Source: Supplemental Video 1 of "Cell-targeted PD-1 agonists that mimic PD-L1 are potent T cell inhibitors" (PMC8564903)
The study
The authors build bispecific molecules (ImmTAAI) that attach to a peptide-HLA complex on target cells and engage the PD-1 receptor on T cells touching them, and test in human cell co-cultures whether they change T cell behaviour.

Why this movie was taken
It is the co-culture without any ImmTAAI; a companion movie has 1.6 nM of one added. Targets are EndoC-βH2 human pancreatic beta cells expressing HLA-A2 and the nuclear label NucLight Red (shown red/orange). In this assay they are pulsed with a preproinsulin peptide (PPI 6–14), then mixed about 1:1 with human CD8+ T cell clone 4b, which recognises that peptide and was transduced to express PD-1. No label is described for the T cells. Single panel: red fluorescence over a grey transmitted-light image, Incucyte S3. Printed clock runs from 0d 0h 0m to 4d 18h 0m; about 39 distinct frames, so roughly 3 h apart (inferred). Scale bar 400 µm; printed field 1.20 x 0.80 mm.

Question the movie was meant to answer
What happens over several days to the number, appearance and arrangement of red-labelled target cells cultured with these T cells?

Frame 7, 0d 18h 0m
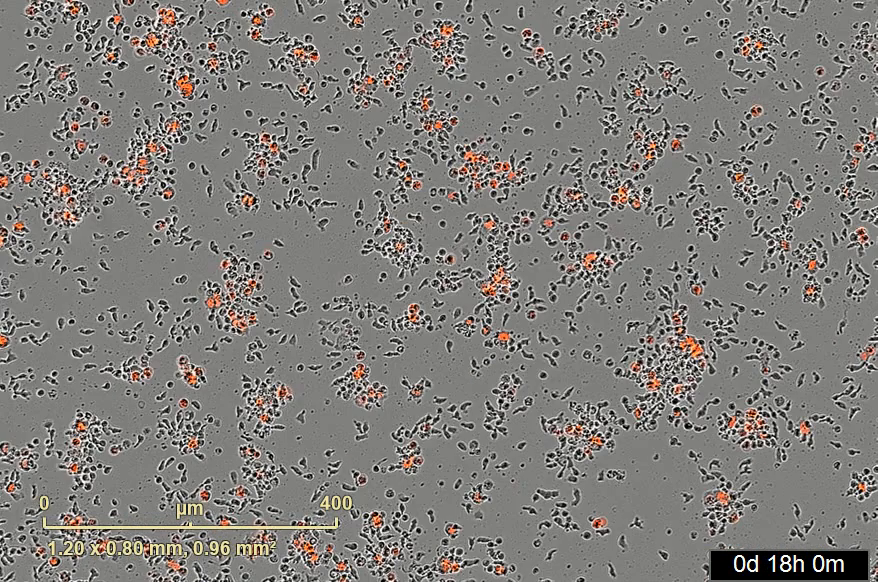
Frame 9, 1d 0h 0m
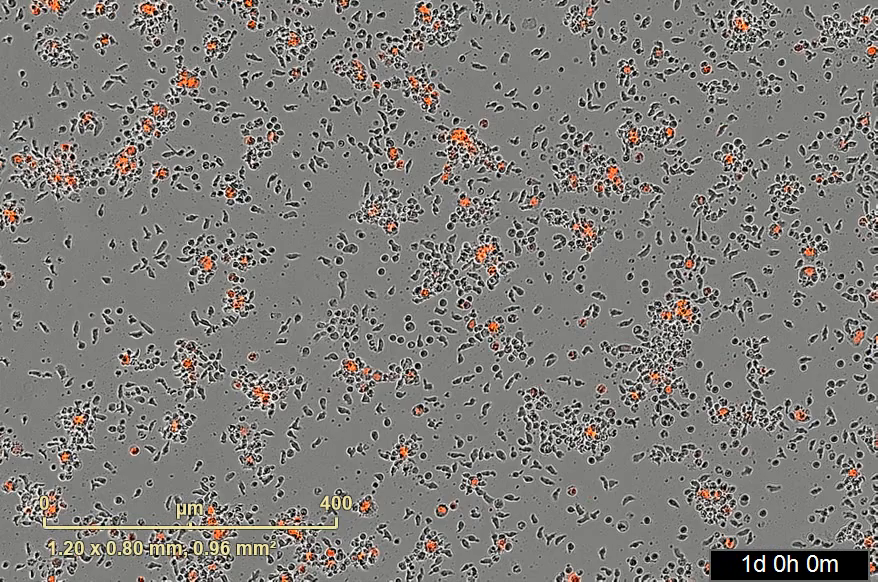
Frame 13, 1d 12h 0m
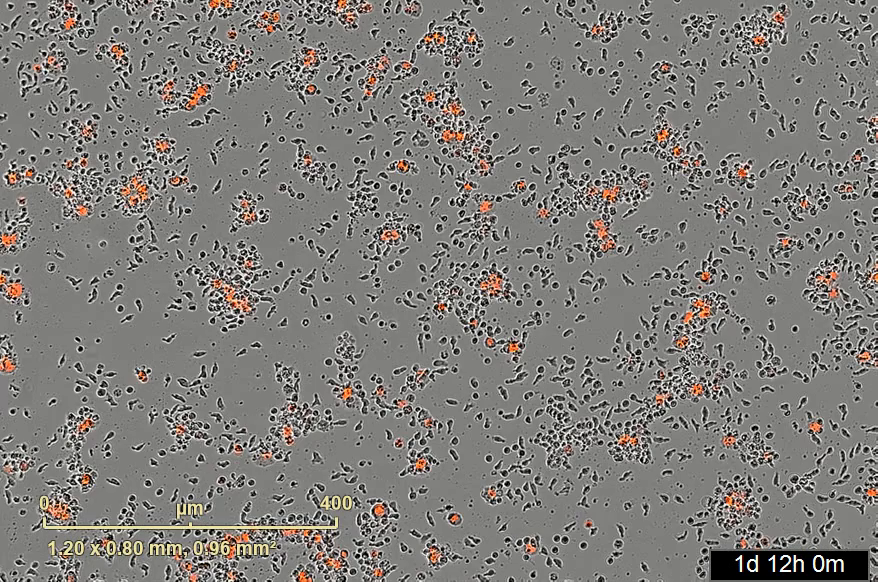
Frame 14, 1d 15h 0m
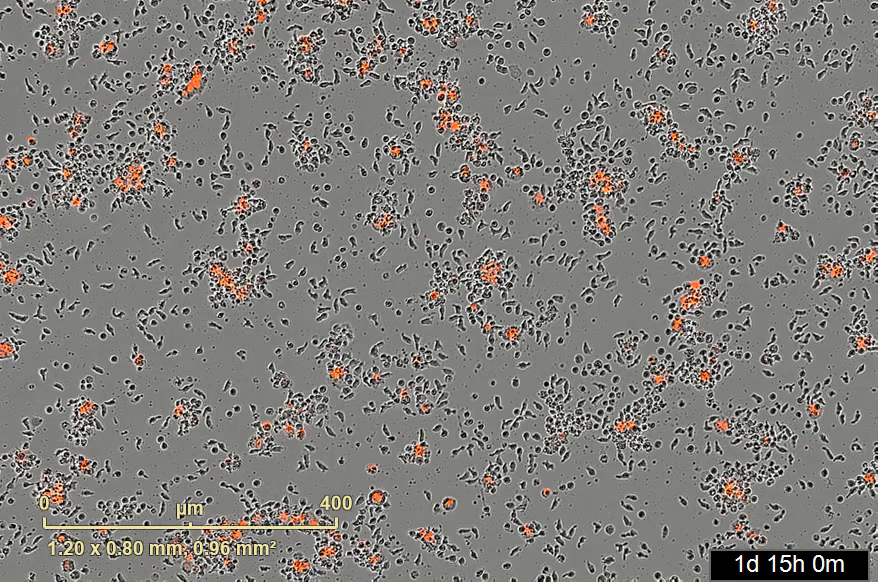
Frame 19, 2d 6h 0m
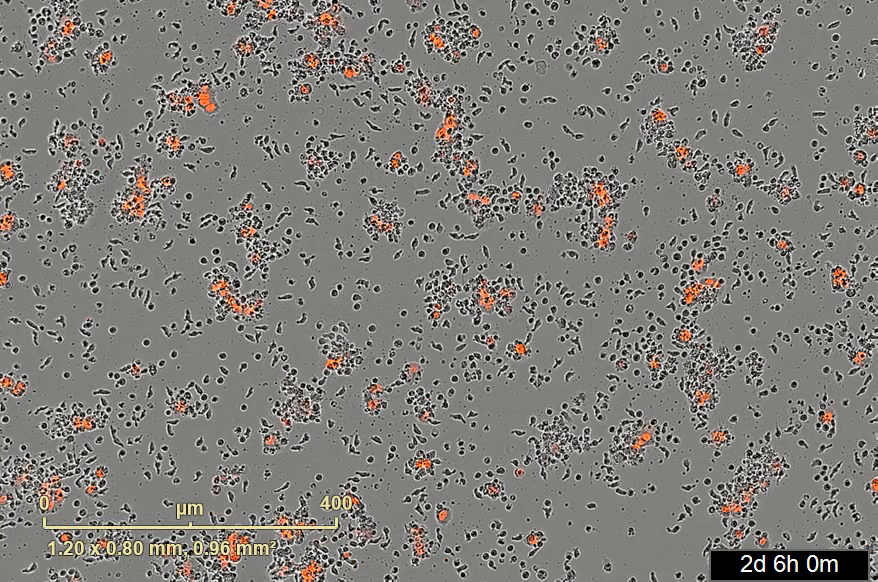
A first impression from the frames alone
The recovering colonies seem to descend from compact bright knots already set apart on the first day. Seen: a compact, strongly labelled knot at upper left is recognisable from about 0d 15h to 18h in every later shown frame. It gains a smooth pale margin by about 2d 0h to 2d 9h and becomes one of the broadest labelled masses. The left-edge ball likewise stays bright. Inference: survival may be decided early and locally, through shielding inside a tight aggregate, low peptide-HLA, or resistant cells, with recovery coming from a few founder groups rather than from all survivors. Individual cells could still have exchanged between frames.

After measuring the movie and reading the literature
Surviving beta-cell colonies trace to many merging clumps
When T cells attack a human beta-cell line, two of the clumps that remain can be followed back to the first day or just after it, but across the field about half of the first-day groups (59 of 122) leave descendants, neighbouring groups merge, and clump size accounts for most of which ones last, with no sign of a few special founders.

The movie follows human beta-line cells attacked by a T cell clone that recognises a preproinsulin peptide. Labelled nuclei fall from about 450 to about 120 by 1d 0h to 1d 6h, then climb to about 208 by 4d 18h. The paper plots this dip and recovery as averaged counts; its figure, tables and supplement for this assay do not ask where survivors come from.

What no measurement here can give is a cause. There is no culture without T cells and no marker of HLA, PD-L1 or death, and frames are 3 h apart.

The first reader's observation holds. The upper-left knot can be followed from 0d 12h, when it was already large, bright and compact for the field, and was among the four largest red groups at every frame ranked from 1d 15h to 4d 0h before splitting. The left-edge ball stays large and bright from 1d 3h, though the frame edge hides its origin.

The stronger reading, recovery from a few founder groups set apart by brightness or compactness, is not supported as stated. The knot absorbs a neighbour and later gives up a piece. The large ball at right formed from a knot and a separate small object. Of the ten largest final groups, nine link to groups at 0d 18h, eight of them to several. Linking is well above chance, 79% against 33% of final area, but 59 of 122 groups contribute, and the ten brightest fare no better than average, 5 of 10.

Size goes with outcome best. At 1d 0h, 7 of 32 small, 18 of 32 middle and 27 of 32 large groups leave linked descendants. Brightness adds nothing once size is known; compactness also adds nothing, but is entangled with size. Giving each nucleus-sized area the same independent chance fits at every early time tested: a clump with more cells is less likely to lose them all.

Several results go the other way. At 0d 18h the size pattern is uneven, 16 of 41, 14 of 41 and 29 of 40. At 1d 0h to 1d 6h large clumps also yield more per starting area, which shielding could cause. The companion movie shows a similar excess, and small dim groups are easily lost in tracking. A fixed-place test found no early prediction.

Surviving clusters are known from tumour cultures, and this line clumps naturally. I judge this a modest new case of a known kind, from one field per condition.

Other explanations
1. Shielding inside tight aggregates. FOR: per-area excess of large groups at frames 9-11; most compact groups do at least as well as average. AGAINST: compactness adds nothing given area (-0.02 to -0.06), though the two are entangled; independent chances fit; the H5 movie shows a similar excess at frames 7 and 11; no per-area excess at frame 7 here. About 15% as main cause; not excluded as a contributor.
2. Intrinsically resistant cells (low HLA-A2 or peptide, induced PD-L1). FOR: low HLA protects human beta lines (PMC4670455). AGAINST: unmeasured here; early brightness is no marker. About 10%; untested.
3. Fading T cell activity, so cells alive at about 24-30 h escape by timing. FOR: minimum near 1d 0h to 1d 6h then steady rise; Supplementary Figure S6A turns at the same time. Compatible with the best explanation; untested.
4. Tracking or display artefact. Displaced-start null is far below the data for frames 5-14. But between frames 4 and 5 only 29% of groups have a neighbour within 10 um, against 58% at frames 9-10, so identity on the first day is weak, and small dim groups are lost more easily, which inflates any size effect by an unknown amount.
5. Late assembly from dispersed targets. Partly true: area-weighted ancestors per final group 2.2 (frame 7) and 1.6 (frame 9); 8 of 9 linked large colonies have several. Local merging, not wholesale gathering.

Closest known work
PMC9489212 (opened), nearest: tumour cells that survive T cells in culture gather into transient cell-in-cell clusters, and lines grown from survivors are as sensitive as parents. Same: survivors in clusters. Differs: tumour cells, membranes imaged, T cell contact induces it; no cell-in-cell structure can be seen here. Left as new: a beta-cell-line case with group linking over 4.75 days, where size, not a few founders, goes with persistence.
PMC8564903 (source, opened): same movie; count dip and recovery; no clump lineage.
PMC6891905 (opened): CAR T cells envelop patterned tumour islands and shrink them over 18 h. No regrowth or size-outcome test in the passages read.
PMC7386628 (opened): simulations of multiple-hit CTL killing; chance and contact time explain uneven killing. Same idea of chance survival; no clumps regrowing.
PMC4670455 (opened): PPI-specific CTL lyse HLA-A2-transduced EndoC-betaH1; low HLA protects. No clump imaging.
PMC12135693 (opened): EndoC-betaH cells readily aggregate. No T cells.

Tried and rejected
Fixed-place test: red within 30 um at the end is unrelated to early area, brightness or compactness for frames 5, 7 and 9, and the registered density map keeps little memory of frames before about 10. Both go against strong first-day determination; clump drift may explain them, so they are kept as counter-evidence, not dismissed. Mutual-nearest-neighbour tracking breaks at merges, so contact linking with a displaced-start null was used. Grey-channel registration of frame 1 to 2 gave a false jump above 100 px; frame 1 was not linked. First gallery script failed at an edge crop and was rerun. Flattening as the whole recovery: rejected, area per peak rises about 25% while peaks rise 1.7-fold. Brightness as predictor: raw rho 0.21-0.33 at frames 7-11, gone once area is fixed. Independent-chance model: tested for misfit, not rejected. Further literature searches gave no closer match.

